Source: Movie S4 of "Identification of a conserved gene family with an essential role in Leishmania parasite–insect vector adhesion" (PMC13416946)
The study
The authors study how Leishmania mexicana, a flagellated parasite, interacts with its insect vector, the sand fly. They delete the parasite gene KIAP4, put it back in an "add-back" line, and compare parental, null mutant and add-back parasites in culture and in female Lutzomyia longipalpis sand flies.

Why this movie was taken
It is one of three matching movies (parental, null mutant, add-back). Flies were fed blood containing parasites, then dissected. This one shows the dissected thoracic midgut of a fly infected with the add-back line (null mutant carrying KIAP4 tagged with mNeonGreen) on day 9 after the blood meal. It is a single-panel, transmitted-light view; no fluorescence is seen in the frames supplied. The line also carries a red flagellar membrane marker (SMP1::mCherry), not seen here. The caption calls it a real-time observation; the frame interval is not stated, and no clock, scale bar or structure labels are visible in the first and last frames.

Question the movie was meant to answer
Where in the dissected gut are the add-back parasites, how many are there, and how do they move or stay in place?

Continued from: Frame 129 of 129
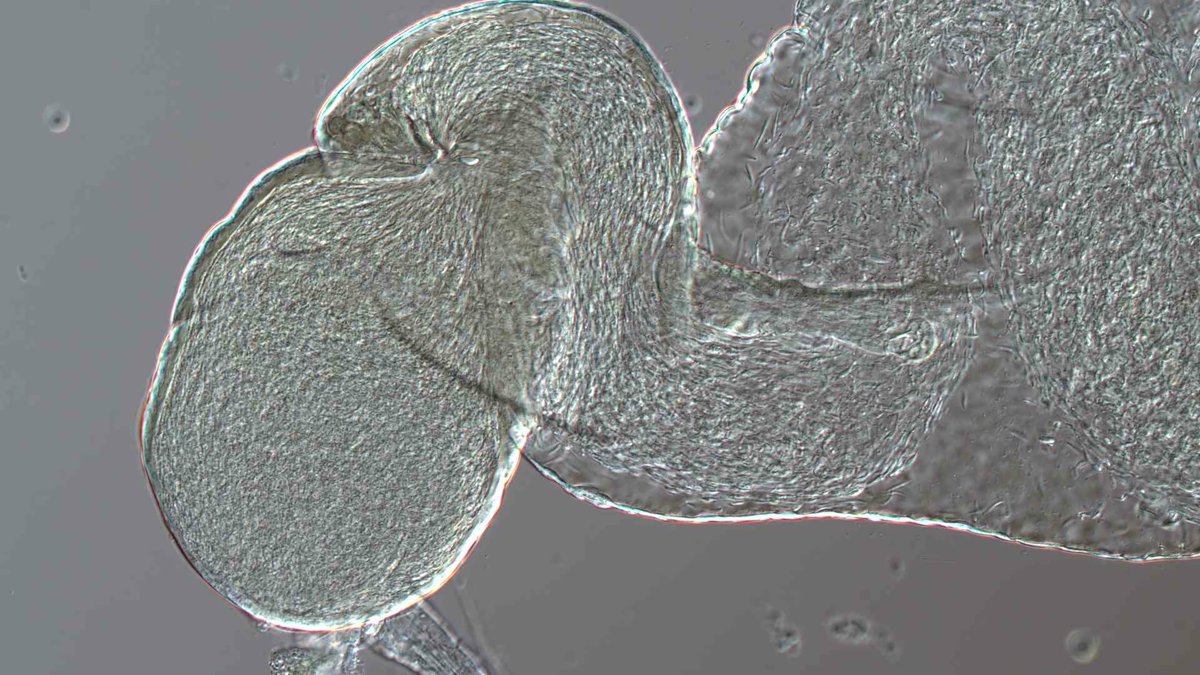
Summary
By day 9 the add-back promastigotes have built a dense infection in the dissected thoracic midgut. In other work, *Leishmania* in the fly swim with a beating flagellum, sit in secreted gel, or anchor to stomodeal valve cuticle through a modified flagellum. Here, at frame 1, parasites already pack the folded, bulging gut, share an orientation around its bend, and form sharp-edged masses in the wider gut, with sparse cells in the clear pockets between.

From frame 1 to frame 129 two motions run together. Cells at the mass borders and in the pockets swing, bend or flick from frame to frame, mostly without leaving their place (frames 1–12, 97–104, 115–129). Meanwhile the packed contents creep as one body: in the narrow segment they move toward the bend by a fifth to a third of a body length, fastest in mid-lumen and nearly still at the wall. Neighbours stay together, the pocket between two masses widens slightly, and the gut wall does not contract. The picture is of beating cells embedded in a viscous material that slowly flows. The caption says real time, but the frame interval is not given.

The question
The movie answers it largely. Add-back parasites crowd the folded region and wider gut, too densely to count, with few in the pockets.

They move little as individuals. One pocket cell drifts more than one body length between frames 15 and 129; most others flex in place. Inside the masses, local cell patterns remain recognisable throughout once the creep is allowed for.

The matching movies sharpen this. The parental masses behave alike, keeping neighbours and creeping slowly. In the null-mutant gut, also crowded, cells rearrange throughout: after 16 frames the local pattern matches itself at 0.53–0.78, against 0.91–0.98 for add-back and 0.92–0.96 for parental. Each line is one gut, and scale and frame interval may differ. Restoring KIAP4 thus goes with a return to parental-like restraint. Earlier work on KIAP1–3 found the same contrast, with heavy loads in all lines but parental and add-back parasites embedded in gel and mutants more motile with little gel (PMC11322530). Gel is not visible here, no flagellum-to-cuticle attachment is resolved, and the valve is not securely identified, so anchorage itself is not shown.

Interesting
1. Parasites around the bend share an orientation and creep along it (frames 1 to 129). Crowding in a curved tube could align them, or the slow flow could. The alignment and creep are certain; which causes which, and what drives the creep, are not. Test: map orientation and flow in z-stacks of SMP1::mCherry flagella, comparing living with immobilised parasites and with the gut cut open to release pressure.

2. Border cells beat while rooted in masses that keep sharp edges beside nearly empty pockets (clearest at frames 115–129). Secreted gel could hold the cells, or entangled flagella could. Confidence is good that cohesion exists, moderate for gel. Test: label proteophosphoglycan, track tracer beads on both sides of the border, and image mutants lacking the gel.

3. The rounded lobe has a finer, less directional texture than the bend. Its cells may be seen end-on, or may be another developmental form, such as the shorter-bodied metacyclics. Confidence is low, since focus could contribute. Test: take z-stacks, then sample each region for body and flagellum length and metacyclic markers.

